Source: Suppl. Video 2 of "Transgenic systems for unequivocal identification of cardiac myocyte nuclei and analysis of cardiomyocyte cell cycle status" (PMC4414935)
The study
The authors make mice whose heart muscle cells (cardiomyocytes) carry a red nuclear label, cross them with a cell cycle reporter line, and use the double transgenic cells in an assay for substances that modify the cell cycle.

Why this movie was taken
It is part of the live video microscopy in that assay. The cells appear to be dissociated ventricular cells from postnatal day 2 αMHC-H2B-mCh/CAG-eGFP-anillin mice, kept in culture. In the assay they are transfected with microRNA-199 or a scrambled control; which was used here is not stated. Red is H2B-mCherry, a histone fusion that marks cardiomyocyte nuclei and stays on the chromosomes throughout the cell cycle. Green is eGFP-anillin, present in cycling cells; its position in the cell (nucleus, cytoplasm, contractile ring or midbody) depends on cell cycle stage. Single two-colour view, 32 frames; frame interval and scale are not given.

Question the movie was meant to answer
What happens over time to the chromosomes and the eGFP-anillin signal in a cycling cardiomyocyte, and what is the cell's fate?

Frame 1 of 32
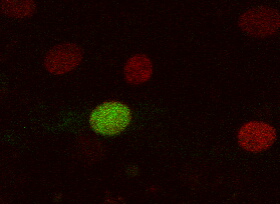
These are heart muscle cells from two-day-old mice, an age at which cardiomyocytes are leaving the cell cycle. In rodent hearts, many go through a last round of DNA synthesis and mitosis, then fail at abscission and end up binucleated (PMC5567176), so entering the cycle does not guarantee two daughter cells. H2B-mCherry follows the cardiomyocyte's chromatin, while eGFP-anillin shows how far the cycle has run. Anillin is an actin- and myosin-binding scaffold held in the nucleus from late G1 through G2, released when the nuclear envelope breaks down, and gathered at the contractile ring and midbody (PMC5249142); APC/C-driven destruction clears it after mitotic exit, so resting cells largely lack it.

Only one cardiomyocyte here is clearly cycling: its nucleus is filled with eGFP-anillin over the H2B-mCherry, with a faint haze in the flanking cytoplasm that probably outlines an elongated cell body. Its smooth, rounded nucleus, with no condensed chromosomes, puts it in interphase with the envelope intact. The strong signal suggests S or G2, though one frame cannot separate these. The neighbouring nuclei carry H2B-mCherry with no clear anillin; the right-hand one has at most a nuclear trace, under a tenth of the cycling cell's, so they are probably quiescent or in early G1. The open question is whether the cycling cell will divide, become binucleated, or stop before mitosis.

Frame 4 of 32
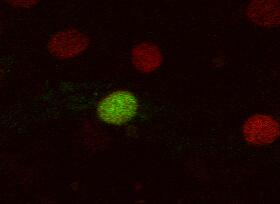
The cycling cardiomyocyte stays in interphase, with its nuclear envelope holding. eGFP-anillin still fills the nucleus with a sharp edge, and H2B-mCherry shows neither condensed chromosomes nor a clear change in nuclear size. Had the envelope broken down, anillin would have spilled through the cytoplasm, so the cell has not passed that point. The steady nuclear signal fits continued S or G2, when anillin is imported into the nucleus and kept away from the cortical actin and myosin it will later organise.

The faint haze beside the nucleus changes its patchy outline from frame to frame without steadily growing. It is probably a small cytoplasmic pool in a cell body that is shifting or contracting, rather than leakage from the nucleus, though a thin overlapping cell could also contribute. Neighbouring cardiomyocytes still show no more than a trace of anillin, so none has visibly entered the cycle. The nuclei's largely shared displacement is more likely drift of the field than migration.

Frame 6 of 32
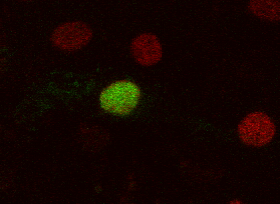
The cycling cardiomyocyte is still in interphase. eGFP-anillin fills its nucleus up to a smooth edge, and H2B-mCherry has not gathered into condensed chromosomes. The nucleus keeps its size and the anillin signal does not clearly rise or fall, so import and retention continue behind an intact envelope. This still fits S or G2, and the cell has not visibly committed to mitosis. The faint haze extends from both sides of the nucleus and rearranges without growing, which supports a long, spread cell body that has not rounded up.

The nuclei no longer all move together: the cycling nucleus and those above it share one shift, while the cardiomyocyte nucleus to the right hardly follows and moves sideways instead. Drift alone cannot explain that. Contraction or tension between attached cells probably adds local movement, although single frames cannot separate beating from slow migration. The neighbouring cardiomyocytes still show no more than a trace of anillin.

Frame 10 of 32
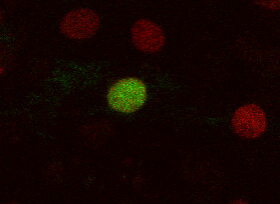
The cycling cardiomyocyte has still not broken down its nuclear envelope, but its chromatin may be starting to rearrange. eGFP-anillin stays inside the smooth nuclear edge. H2B-mCherry shows no visible chromosomes, yet it has become slightly stronger toward the nuclear rim relative to the centre, a shift the neighbouring nuclei do not share. Chromatin often gathers along the envelope as it begins to condense, so this may be late G2 or early prophase; the change is small and varies from frame to frame, so I would not call mitotic entry on it. Anillin would look the same in either case, because it leaves the nucleus only when the envelope breaks down.

The faint anillin haze persists on both sides of the nucleus, with a small patch reaching toward the cardiomyocyte on the right. This still fits a spread body with long extensions, although the patch could belong to another cell.

The cycling nucleus now separates from the two nuclei above while the gap to the right-hand nucleus narrows. Field drift cannot change these spacings; contraction, cell spreading or nuclear repositioning probably contributes. The neighbouring cardiomyocyte nuclei still lack clear anillin.

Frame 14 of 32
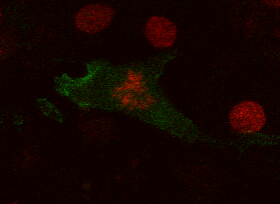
The cardiomyocyte has entered mitosis, and its nuclear envelope has broken down. Just before, H2B-mCherry became patchier and stronger at the nuclear rim than at the centre, which fits late prophase, with chromatin condensing against the envelope. In that same frame most eGFP-anillin was still inside, but the nuclear signal had dropped by nearly a fifth and the cytoplasm had brightened on both sides, so release was probably already beginning. One frame later anillin had spread through the cytoplasm and the chromosomes lay bare in a ragged, lobed cluster. CDK1-driven disassembly of the envelope probably explains the release; the cell's total anillin barely changes, so it is redistributed rather than newly made. The chromosomes have since drawn slightly closer together without forming a plate, so this is prometaphase, with spindle microtubules presumably capturing and moving them.

The released anillin now outlines a spread, branched cell with a long process passing the right-hand nucleus, so most of the earlier haze was this cell's own cytoplasm. Anillin is strongest along the concave left edge, probably bound to cortical actin and myosin; this is not a contractile ring, since the chromosomes have not separated. The cell has not rounded up, perhaps because adhesions hold it. The neighbours show no sign of cycling.

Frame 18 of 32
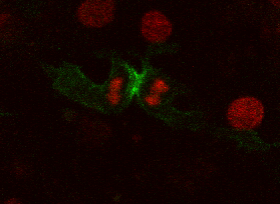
The cardiomyocyte has separated its chromosomes and begun cytokinesis. One frame after the prometaphase cluster, H2B-mCherry still marks a single, two-lobed mass, perhaps a plate seen obliquely. By the next frame two compact chromosome sets lie well apart, so APC/C-triggered cohesin cleavage and spindle pulling probably acted within one interval. Their spacing then barely changes while the cortex between them moves in.

eGFP-anillin dims along the concave left edge and gathers at the cortex midway between the sets, sharply on the lower side and more diffusely on the upper. The lower side indents first, then the upper, and a bright, narrow anillin band now spans the constricted waist. RhoA activated by the spindle midzone probably recruits this actin-myosin ring.

In binucleating rat cardiomyocytes, anillin is reported to be misplaced or diffuse at the midbody (PMC5567176). A focused, central band does not settle the matter, however: another movie of this study shows a cardiomyocyte that forms one and still ends with two touching nuclei in one spread cell. The stronger sign here is that the cell's own outline narrows from both sides. Abscission is not yet shown, and furrows can regress. The cell divides while keeping its long processes, without fully rounding.

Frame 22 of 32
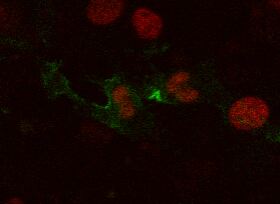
The cardiomyocyte has closed its furrow and is in late telophase, with two cell bodies joined at most by a narrow bridge. The ring shrinks fastest at first, pulling eGFP-anillin from a band into a compact spot within one frame. The spot then persists as the left cell body draws away on a longer neck, which fits a midbody, where anillin is known to anchor the membrane to the remains of the ring. It ends nearer the right daughter, probably because the two cells pull on the bridge unequally; the furrow itself was central.

The H2B-mCherry masses swell and dim while their total signal holds, as expected when chromatin decondenses. The right one opens into a horseshoe, a shape common in newly re-forming nuclei, and a faint anillin signal now coincides with it, brighter than the cytoplasm beside it and than the horseshoe's gap. This is probably early re-import through a re-forming envelope; the left nucleus does not stand out from its cytoplasm. Cytoplasmic anillin fades, probably through early APC/C-driven destruction, although it first brightens again along the left daughter's concave cortex.

The chromosome sets move apart and the outline is cut through, which further favours two daughters over binucleation. The link to the left daughter is now very faint, but thinning or a shift out of focus could look the same as abscission.

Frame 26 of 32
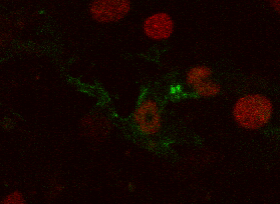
The two daughters are rebuilding interphase nuclei and spreading apart, with no sign of the furrow reopening. The left daughter's H2B-mCherry opens from a bar into a closed ring around a chromatin-poor centre and expands by about a third, while the right keeps its horseshoe with little change. Both fit decondensation of chromosomes that were packed around a spindle axis; a nucleolus could also make the left one's gap. A faint eGFP-anillin signal follows the right nucleus and stands above the cytoplasm beside it, so a small amount is probably being re-imported; in the left daughter the surrounding cytoplasm is as bright, so re-import cannot be judged there.

eGFP-anillin persists as a bright, irregular midbody-like spot beside the right daughter, with a tail running along that cell. Faint strands toward the left daughter come and go, so abscission remains unproven.

The left daughter's body shifts away from its long process, its nucleus dropping farther below its sister's level, and its cytoplasm extends new projections beneath. This probably reflects crawling and re-spreading, which would pull on any remaining bridge. Neighbouring nuclei stay without clear anillin.

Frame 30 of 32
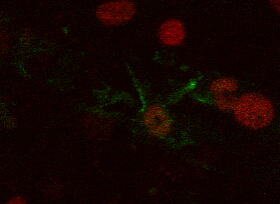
The two daughters keep returning to interphase while a possible bridge between them is stretched. The left H2B-mCherry ring holds its size and oval outline while its chromatin-poor centre begins to fill in; the right nucleus swells slightly but stays an open horseshoe. Faint eGFP-anillin is now brighter over both nuclei than in the cytoplasm around them, more clearly so in the left than before. Small amounts are therefore probably being imported as the envelopes re-form, at no more than about a quarter of the mother nucleus's level.

The midbody-like anillin cluster condenses from paired bright spots into one dimmer, elongated focus. A strand from it to the left daughter becomes more continuous and straightens. It may be a bridge under tension, meaning abscission is probably incomplete. A cell edge or process could look similar: a second thin, straight filament lengthens from the left daughter's other shoulder, where no sister lies.

The left daughter's long process breaks up into fainter patches, probably through retraction and anillin loss. The right daughter's nucleus moves until it meets or overlaps the neighbouring cardiomyocyte nucleus, which barely moves; contact in this view does not imply fusion. The furrow still shows no regression.

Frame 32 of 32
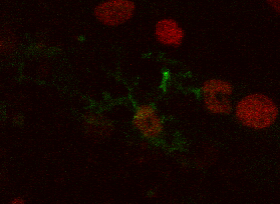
The daughters finish the movie as two separate cell bodies, but whether the bridge has been cut cannot be read from anillin. The strand to the left daughter thins first, then is no longer visible in the final frame, while the midbody-like focus becomes a short rod that swings upright and moves away from the right daughter's nucleus farther than the nuclei themselves shift, ending about midway between the two. A cut on the left side alone should let the rod recoil toward the right daughter, the opposite of what happens, so its right-hand link has probably also lengthened or loosened; that link is now indistinct. In HeLa cells anillin leaves the midbody before abscission (PMC9656288), so the strand could have lost its label or left focus while the bridge survives.

The right daughter's nucleus pulls clear of its neighbour, so their contact was transient, and its horseshoe still opens on the far side; the left ring's centre becomes less distinct. Both nuclei keep a faint anillin signal above their surroundings, far below the mother's level, which fits exit toward G1 with only residual import.

This cardiomyocyte therefore completed mitosis and furrowing without regression, favouring division into two mononucleated daughters over binucleation, with final abscission unresolved.

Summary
Cardiomyocyte chromatin carries H2B-mCherry, while eGFP-anillin follows a cytokinesis scaffold that is nuclear in interphase and acts at the cortex during division. Times are frame numbers because the interval is unknown. Through frame 10, one mononucleated cardiomyocyte held anillin inside an intact nucleus, fitting S or G2, with H2B-mCherry shifting slightly toward the rim from about frame 8. By frame 12 chromatin was condensing and anillin had begun to leave; by frame 13 the envelope was gone and anillin filled the cytoplasm. Sister chromosomes separated by frame 16. By frame 18, anillin had dimmed at the concave cortex and formed a central ring that cut deeply between the two sets, probably under spindle-directed RhoA. By frame 22 the ring had shrunk to a midbody-like focus between two cell bodies. Through frame 32, chromatin decondensed into ring- and horseshoe-shaped nuclei, faint anillin reappeared over them (right from about frame 20, left from about frame 28), cytoplasmic anillin declined, probably through APC/C-driven destruction, and the daughters respread. The focus became a rod as its strand to the left daughter disappeared. Neighbouring cardiomyocytes never showed more than a trace of nuclear anillin.

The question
The movie answers the sequence clearly and the final fate only partly. Anillin passes from nucleus (frames 1–12, already falling at 12) to cytoplasm and cortex (frames 13–15), contractile ring (frames 16–18) and midbody-like focus (frames 19–32). H2B-mCherry shows condensation, separation into two sets and re-formation of two nuclei. The outline cut through from both sides, the nuclei moving apart and the separate cell bodies, with no regression, favour two mononucleated cells. A central anillin band alone would not: in another movie of this study a cardiomyocyte forms one, yet its nuclei draw together and touch inside one spread cell. Abscission is unresolved: the connecting strand is missing only in the last frame, and in HeLa cells anillin leaves the midbody before abscission (PMC9656288). This matters because rodent cardiomyocytes can binucleate by failing at abscission (PMC5567176). One cell, with treatment unstated, cannot show whether microRNA-199 caused this division.

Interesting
First, the cardiomyocyte divides without fully rounding and keeps long processes (frames 14–18). Retained adhesions may anchor it and help orient the spindle. I am confident of the shape, unsure of the cause. Imaging paxillin or N-cadherin, or confining cells on micropatterns, would test this.

Second, the furrow is central, but the anillin focus later lies near the right daughter (frame 26), then swings upright and moves away from that nucleus to about midway (frame 32). Unequal pulling could explain the first step. A cut on the left alone does not explain the second, because recoil should carry the rod toward the right daughter; loosening of the right-hand link, or loss of both links, fits better. Confidence is good for the movement, low for the cause. A membrane marker with tubulin and CHMP4B, or photobleaching across the bridge, would test it.

Third, daughter chromatin keeps gaps through frame 32, a ring on the left and a horseshoe on the right, while a little anillin returns to both nuclei. Chromosome packing around the spindle pole, nucleoli or slow decondensation could explain the gaps. The nuclei of the binucleating cell in the other movie also regain faint anillin, so this marks re-forming nuclei rather than fate. The shapes are clear, their cause is not. Lamin, fibrillarin and centrosome markers in three-dimensional imaging would separate these.

